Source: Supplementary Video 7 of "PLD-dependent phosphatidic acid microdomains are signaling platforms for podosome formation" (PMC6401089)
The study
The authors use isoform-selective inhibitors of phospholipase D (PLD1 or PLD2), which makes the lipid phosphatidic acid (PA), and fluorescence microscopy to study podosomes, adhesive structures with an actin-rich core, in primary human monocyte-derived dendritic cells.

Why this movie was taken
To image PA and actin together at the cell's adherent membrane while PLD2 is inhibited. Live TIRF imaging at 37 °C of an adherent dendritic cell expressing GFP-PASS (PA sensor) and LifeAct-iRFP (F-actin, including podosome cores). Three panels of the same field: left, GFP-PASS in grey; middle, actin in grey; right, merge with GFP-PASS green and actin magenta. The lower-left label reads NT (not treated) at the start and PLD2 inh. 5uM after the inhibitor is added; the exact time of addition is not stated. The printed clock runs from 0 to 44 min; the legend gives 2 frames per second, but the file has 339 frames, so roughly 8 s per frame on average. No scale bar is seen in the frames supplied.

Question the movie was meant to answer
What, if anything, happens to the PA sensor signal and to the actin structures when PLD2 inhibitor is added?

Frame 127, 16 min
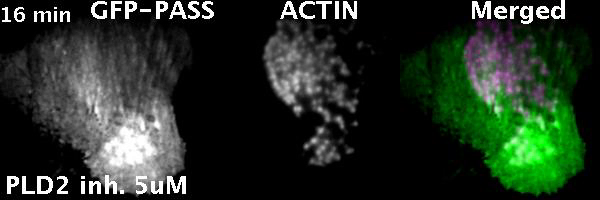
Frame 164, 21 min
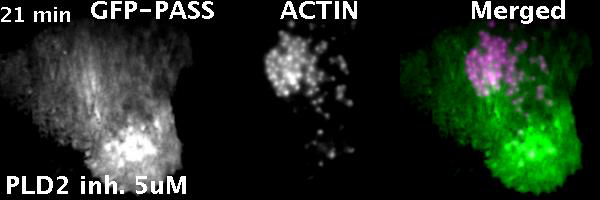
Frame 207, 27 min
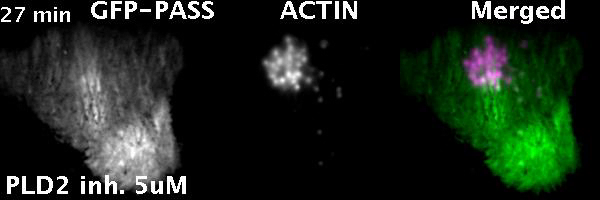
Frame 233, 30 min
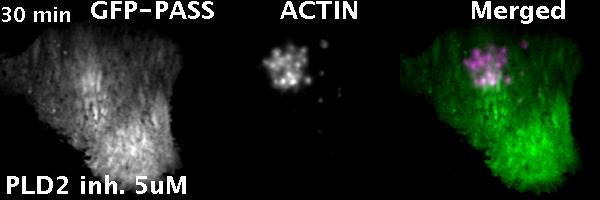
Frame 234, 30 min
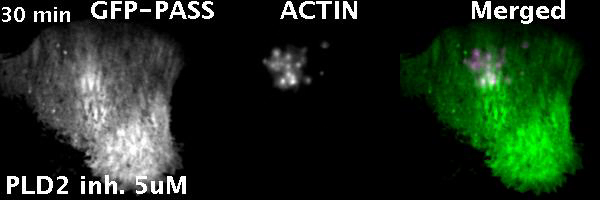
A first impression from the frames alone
Podosomes disappear with almost no replacement under PLD2 inhibition, while the cell stays spread. Seen: within continuous stretches after the label, cores fall from about 86 to 60, then 27, then 21, and about nine remain at 36 min. Before the label, cores were lost locally but the total held level or rose. Cores fade where they stand and gaps stay empty. The cell keeps most of its adherent area. Inference: core initiation or renewal fails rather than the cell detaching, and other adhesions hold it down. One cell without a vehicle control cannot prove PLD2 dependence.

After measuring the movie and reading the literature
PLD2 inhibitor dissolves podosomes; cell stays spread
After a PLD2 blocker is added, an immune cell loses nearly all of its actin-rich adhesion dots because existing dots vanish faster and few new ones appear, while the cell stays spread; the paper itself reports this loss using this same movie.

Podosomes are short-lived actin dots that dendritic cells normally keep replacing. The first reader saw that under PLD2 inhibitor the dots go, are hardly replaced, and the cell stays spread. The pixels confirm this in the one cell shown. Counts rose from 94 to 123 before the label, then fell from 102 to 27 in one continuous stretch and to 9 by 36 min. Three cuts add steps that must not be read as biology, but the decline continues between them. Up to frame 233 the surviving cores stay bright while neighbours vanish, so uniform bleaching is not the cause; the sensor-covered footprint ends at about 90% of its pre-drug area.

The cause cannot be tested within the movie: there is no live vehicle, drug washout or genetic control, and no marker of what still anchors the cell.

The reader inferred that renewal fails. That is about half right. Per core, new dots appeared two to three times less often and existing dots disappeared about twice as fast, also among uncrowded cores (6 births, 54 deaths). By time windows the birth drop holds (p 0.005) but the death rise is marginal (p 0.053), and blurring untreated frames raises apparent deaths, though never lowers births. Simple arithmetic supports both changes: stopping births alone would leave about 50 cores, and 28 were left.

Other movies give the right contrast. In 1 of 1 further PLD2-inhibited cell, podosomes fade within about 2.5 min while a podosome-free area keeps its brightness; births cannot be judged there. n-Butanol takes cores from about 124 to 42, with partial recovery to 79 after washout. Neither PLD1-inhibited cell collapses, although one shrinks from 170 to 111 cores, nor does an untreated cell.

The paper reports the finding outright. Its text cites this movie for podosome dissolution, Fig. S8 shows its 0 and 32 min frames with profiles from 4 cells, Fig. 2 quantifies the loss against DMSO, and Fig. S3 addresses spreading. Two caveats: the overall displayed sensor signal rises rather than being lost, so only the core-centred pattern can be said to go; and Fig. S3b draws a lower mean area at the effective dose although the text says none.

Normal dendritic-cell core lifetimes and PLD-deficient macrophage defects are published. What is left is the split between faster loss and rarer appearance, in one cell. The finding itself is the authors' own and is scored low.

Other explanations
(1) Only renewal fails, cores otherwise age normally: about 20%. For: births fall in all settings; death rise is p 0.053 by windows. Against: uncrowded cores die 2-3 times faster (54 events), and Video 4 dissolves in minutes. (2) Bleaching or focus shift: under 5% for the loss as a whole. For: steps at cuts, softer sensor image after 127, dimming after 234. Against: survivors stay bright to 233; Video 4's podosome-free area stays level. (3) Phototoxicity or spontaneous dispersal: about 7%. For: the paper mentions phototoxicity with fast acquisition; 44 min TIRF. Against: counts hold or rise for 16 min, then fall at the label; PLD1 and untreated movies keep their cores, though they are shorter (23 min and 9 min). (4) Off-target or medium-change effect: 10-15%. For: only 5 uM works (Fig. 2b). Against: PLD1 inhibitor addition is tolerated; n-butanol agrees and t-butanol does not (Fig. 1b,c). (5) Detachment or retraction: under 5% in this cell. Fig. S3b nevertheless draws a lower mean area at 5 uM PLD2 inhibitor.

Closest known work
PMC6401089 (opened): the nearest; same movie, same loss, same claim that spreading persists. Left as new: only the split into faster core loss and rarer core appearance. PMC3557251 (opened, passages): mouse macrophages lacking PLD1 or PLD2, or given FIPI, have isoform-specific actin and podosome changes; fixed cells, no live loss seen in the passages read. PMC4179490 (opened, passages): mouse dendritic cells, actin cores live 196 +/- 23 s on longer-lived beta2 integrin, and podosomes dissolve after LPS or PGE2; same kind of dissolution, other trigger, with normal turnover measured. Search hits not opened: PMC3609734, PMC3136926.

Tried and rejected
PA-sensor level as predictor of which cores survive: none (rho 0.02, p 0.87, 105 cores); brighter cores (rho 0.32) and those near the final cluster (rho -0.30) last longer, weak and expected. Deaths by time windows: p 0.053, not significant. Relative threshold in Video 4 failed, following noise once cores were gone (75 to 339 spots). A looser fixed threshold in Video 4 gave births unchanged or higher (0.033, then 0.080) and only the strict one gave zero, so Video 4 does not test births. Fixed thresholds in Video 5 gave a false decline from dimming (75 to 40); the relative one gave a steady 53-58. Video 3 (PLD1) went from 170 to 111 cores with a brief death rise (0.055, 0.078, then 0.047), so a PLD1 movie is not wholly flat. Sampled 'births' after the label were mostly splitting clumps, and untreated ones in crowds are ambiguous too. My earlier remark that the Video 4 cell dims overall at the drug was wrong: its podosome-free area stays level at 43-42 over the dissolution.

